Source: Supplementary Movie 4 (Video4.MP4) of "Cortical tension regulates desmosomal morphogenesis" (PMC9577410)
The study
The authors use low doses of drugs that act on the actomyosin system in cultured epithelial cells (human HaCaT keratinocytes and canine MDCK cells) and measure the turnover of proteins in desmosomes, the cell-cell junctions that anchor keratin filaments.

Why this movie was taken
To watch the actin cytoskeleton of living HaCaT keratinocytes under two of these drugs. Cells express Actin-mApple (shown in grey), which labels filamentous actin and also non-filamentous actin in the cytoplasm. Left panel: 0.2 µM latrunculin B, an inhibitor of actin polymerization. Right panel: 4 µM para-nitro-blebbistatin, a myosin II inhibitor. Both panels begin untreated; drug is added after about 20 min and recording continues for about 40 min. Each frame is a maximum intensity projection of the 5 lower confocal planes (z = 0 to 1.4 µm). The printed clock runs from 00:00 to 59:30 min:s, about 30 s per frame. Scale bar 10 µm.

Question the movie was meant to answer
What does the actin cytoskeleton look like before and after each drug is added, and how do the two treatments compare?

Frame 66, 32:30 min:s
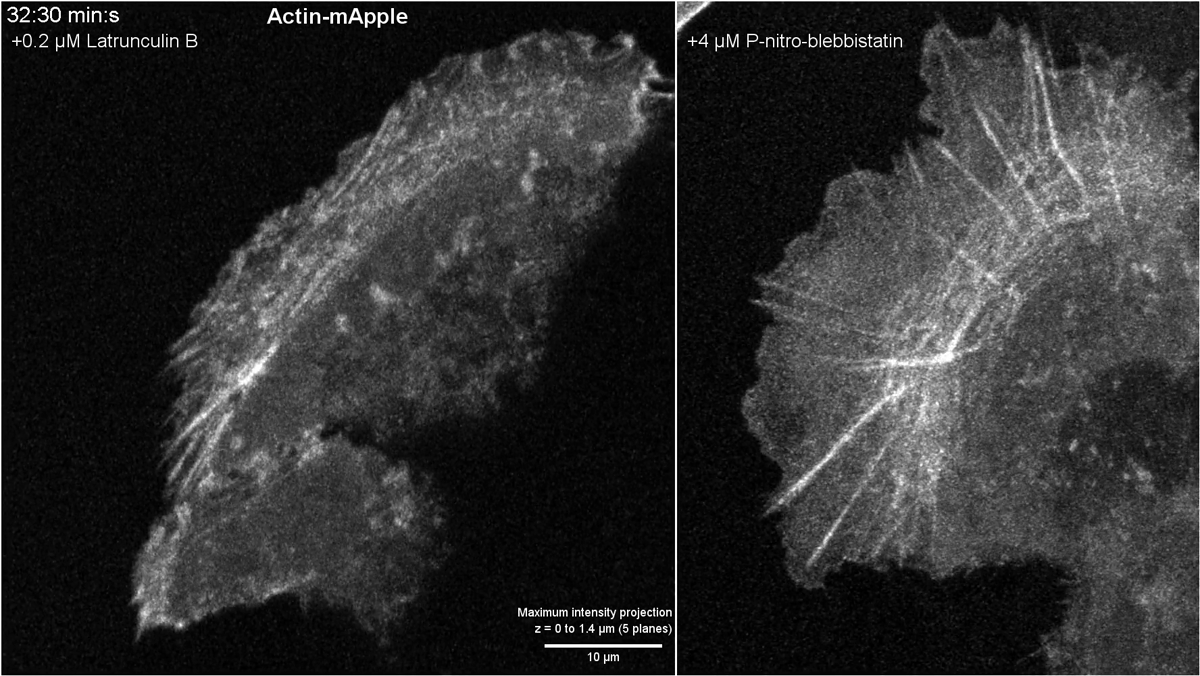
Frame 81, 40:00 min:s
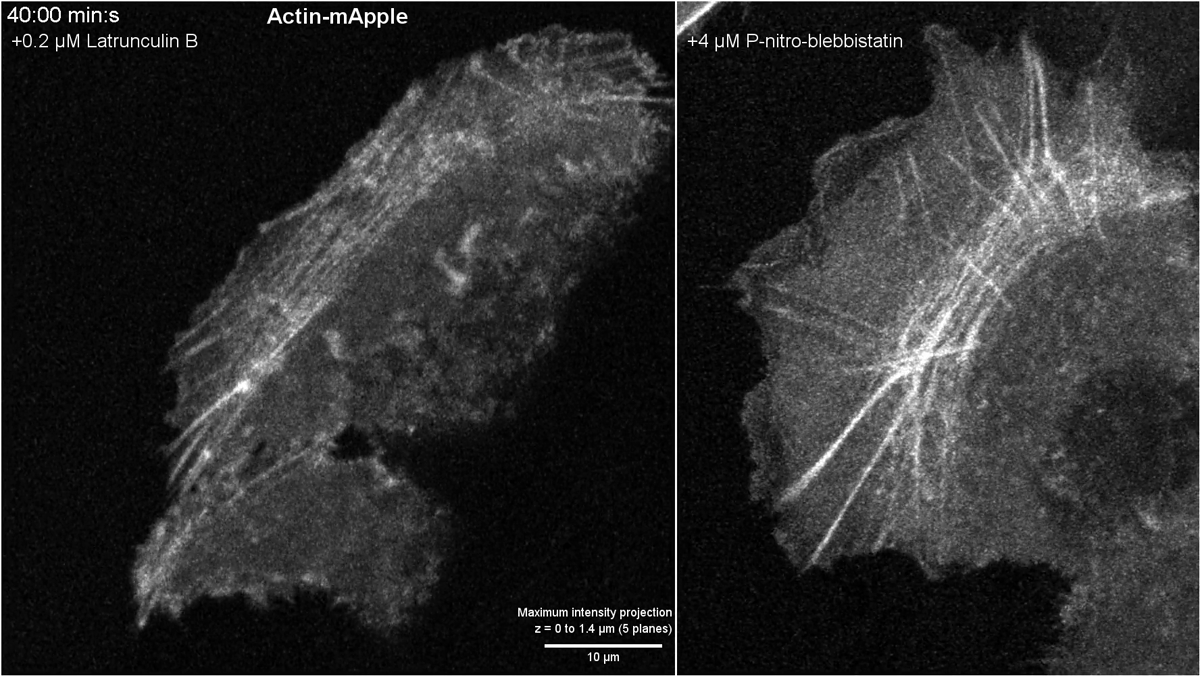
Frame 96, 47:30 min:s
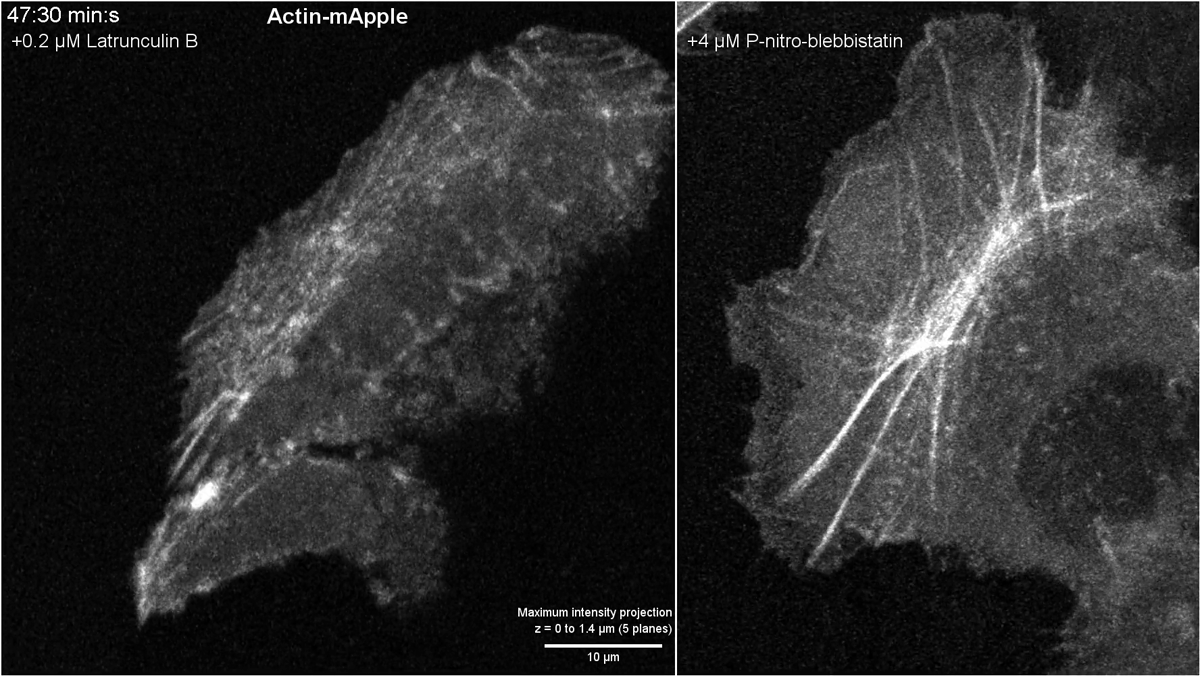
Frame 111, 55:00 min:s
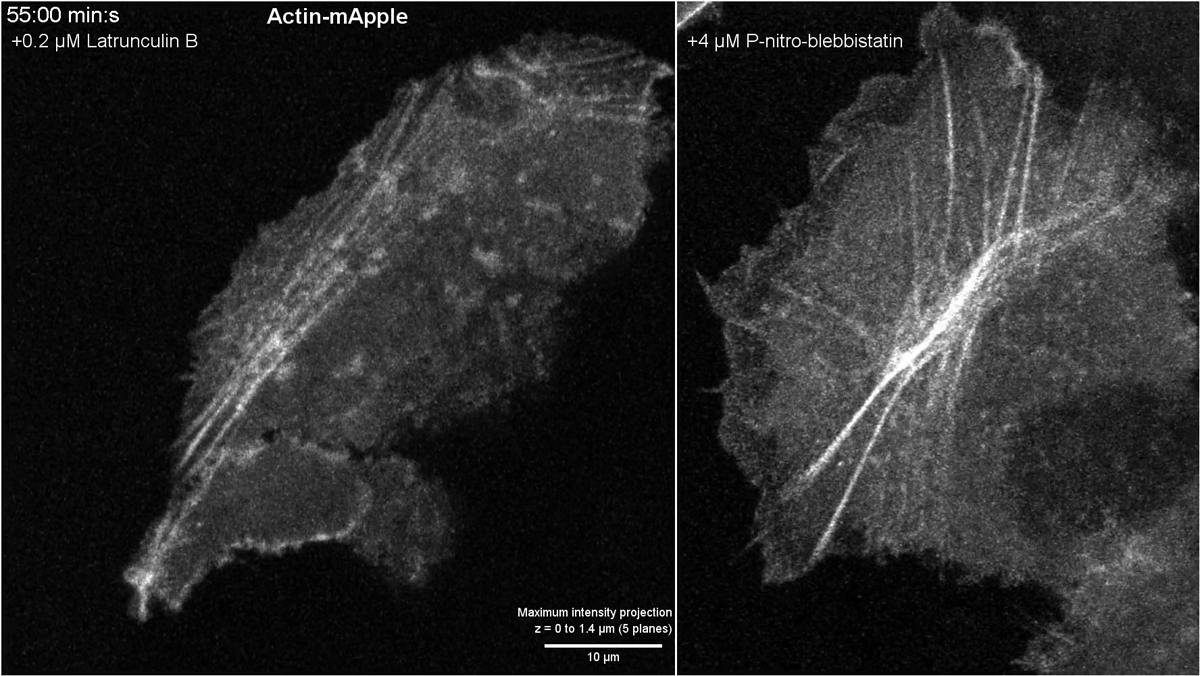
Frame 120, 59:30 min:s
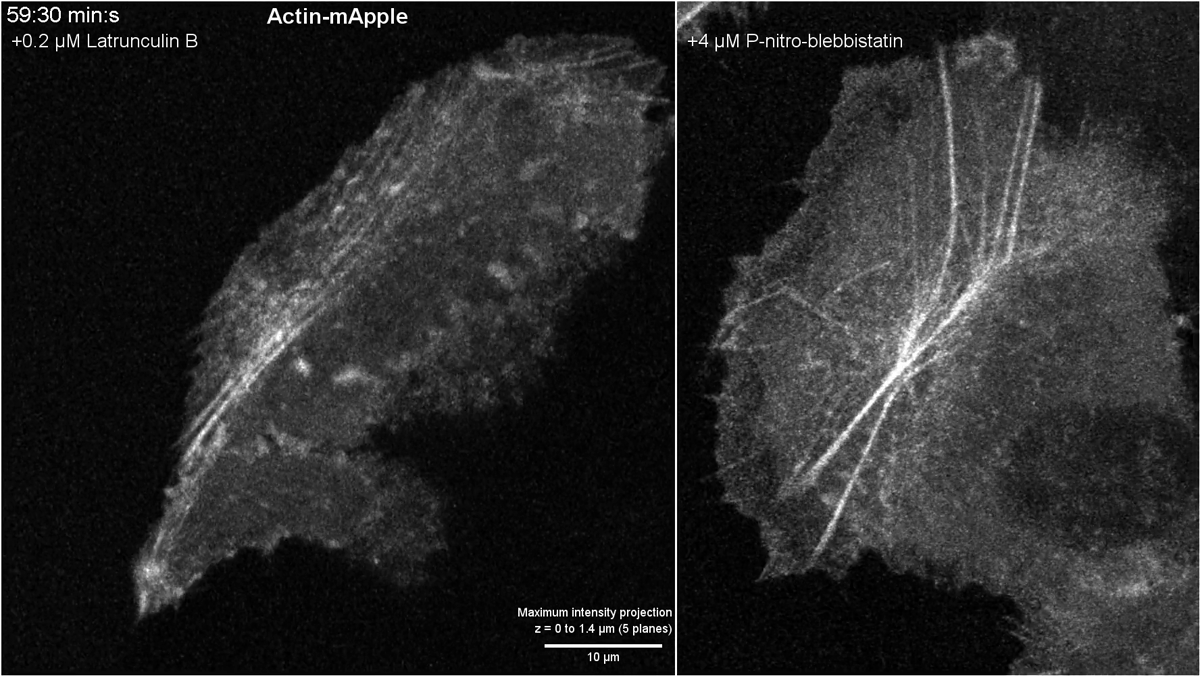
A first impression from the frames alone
The arc straightens, then bends the other way, and joins radial fibres into long margin-to-margin cables under a myosin II inhibitor. Seen: before drug and up to about 32:00 the arc curves around the nucleus. From about 40:00 its strands gather, by 47:30-56:00 it is a nearly straight cable, and by 59:30 a long fibre from the upper margin bends toward the nuclear side and runs into a crossing with the lower bundles. Known: in other cells, ventral stress fibres form when radial (dorsal) fibres and arcs merge, and this is thought to need myosin II tension. Inference: the network moves from arc-plus-radial toward ventral-like fibres anchored at both ends while the inhibitor is present. Straightening and reversed curvature suggest a changed balance between inward flow and pull from the outer anchors. Partial inhibition might slow flow more than it lowers bundle tension, or the drug may be weakened by this dose. This goes beyond the notes, which describe compaction but not the change of curvature or fibre class.

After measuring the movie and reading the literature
Curved actin arc becomes a straight cable
In one skin cell given a low dose of a drug that blocks the motor myosin II, the curved actin bundle in front of the nucleus slowed its inward slide and gathered into a nearly straight cable running in line with fibres to two cell edges, but part of this change began before the drug and no untreated movie exists to show what the drug did.

What cannot be tested comes first. This is 1 of 1 blebbistatin cell, with no vehicle movie, no myosin or adhesion marker and no 3D stack, so drug action, tension and true fibre fusion are untested. Nothing here extends beyond this cell.

The cell begins with a curved actin arc in front of its nucleus and radial fibres reaching to the margin. It ends with a narrow, nearly straight cable that runs in line with fibres at the upper and lower margins. The reader's description of straightening holds. Two parts do not hold as written.

First, reversed bending is unsettled. Automated traces do change sign after drug, which favours the reader, but they jump between strands and return near zero late. By eye, nuclear-side strands keep their original curve until about frame 100 and then fade. The margin-to-margin route already bulged 8 µm toward the nucleus at frame 52, fell to 4.3 µm and ended at 5.0 µm. Joining is also visual only: the route's weakest point did not clearly strengthen, though its median contrast rose.

Second, part of the change predates the drug. Upper radial fibres turned from 82° to 63° before drug, stalled about 17 min, then reached 32°. The stall began together with medium handling and a focus disturbance. Inward strand flow was about 0.25 µm/min before drug and for about nine minutes after, fell to 0.01-0.07 and rose slightly to 0.06-0.11 at the end. Bundle width was not monotonic, although the last ten frames were narrowest.

Slower flow with a straighter bundle fits the reader's mechanism, and equally the known maturation of arcs into ventral fibres (PMC4714978). The match is imperfect: one long fibre here meets the cable near its middle, whereas in that work only end-linked fibres align. Cell turning is a live rival, because the nuclear region moved during the second phase.

Drug specificity is not supported. The one latrunculin cell also straightens by eye, with a noisy trace already falling before drug. The paper's fixed DMSO field at 120 min shows long straight bundles. The three other movies contain no actin.

The paper reports translocation toward the cell centre and control-like F-actin, not this sequence. What is left as new is a known kind of event proceeding in one HaCaT cell with 4 µM para-nitro-blebbistatin present, after a pause of unknown cause. Residual myosin activity is the simplest account. It is inferred, not shown.

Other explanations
(a) The drug itself drives straightening by slowing flow more than it lowers tension (the reader's idea): about 15%. For: flow falls from about 0.25 to 0.01-0.07 µm/min while the cable forms. Against: turning began before drug; slowing also fits normal maturation; the latrunculin cell straightens too, visually; no vehicle and no force readout. (b) Drug effect weakened with time and the second phase is recovery: about 10%. For: stall then resumption. Against: flow does not recover, apart from a slight rise at f107-114; drug level not measured. (c) Cell turning or shape change re-orients the fibres: about 12%. For: nuclear-region centroid moves from (414,493) f86 to (461,443) f118, a crude threshold measure, during the second turning phase. Against: several distal fibre positions stay nearly fixed in kymographs. (d) The long cables are overlapping fibres at different heights: about 5% for the whole event, but not excluded for any single crossing. For: X-shaped crossing and low weakest-point contrast. Against: fibres turn and brighten together over tens of frames. Remaining few percent: other causes.

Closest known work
Nearest: PMC4714978 (Tojkander 2015; opened, passages read). Same: arcs fuse during inward flow, end-linked fibres align, a straight fibre results; dorsal fibre elongation about 0.25 µm/min, near the arc flow here. Differs: untreated U2OS; ML-7 rapidly disassembled most arcs and ventral fibres, and Y-27632 made arcs abnormal or absent. Left as new: the sequence in one HaCaT cell with 4 µM para-nitro-blebbistatin present, including the stall. PMC3396643 (Shutova 2012; opened). Same: arcs thicken and straighten while moving inward. Differs: after washout of 100 µM blebbistatin, REF52 fibroblasts. PMC7415145 (opened). Same drug at 5 µM: central-fibre myosin exchange unchanged, peripheral slightly faster (significant only at 7.5 µM). Differs: FRAP, not architecture. PMC9061773 (search result only, a check, not opened): arcs and dorsal fibres convert to ventral fibres in EMT. PMC7109629 and PMC7877910: search results only, not opened.

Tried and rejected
Quadratic curvature and dynamic-programming sagitta: sign favours reversal in f42-100, but overlays show trace jumps, so neither side is decided. Inner-edge curvature: sign unstable. An outward flow reversal suggested by the first kymograph was not supported in the three central bands, which move inward throughout. The f38 minimal path ran along the panel border and was discarded, so the route has no pre-drug baseline. Weakest-point continuity was tried as a test of joining and showed no clear rise. Other movies cannot serve as actin controls. A check failed and was rerun as a check.

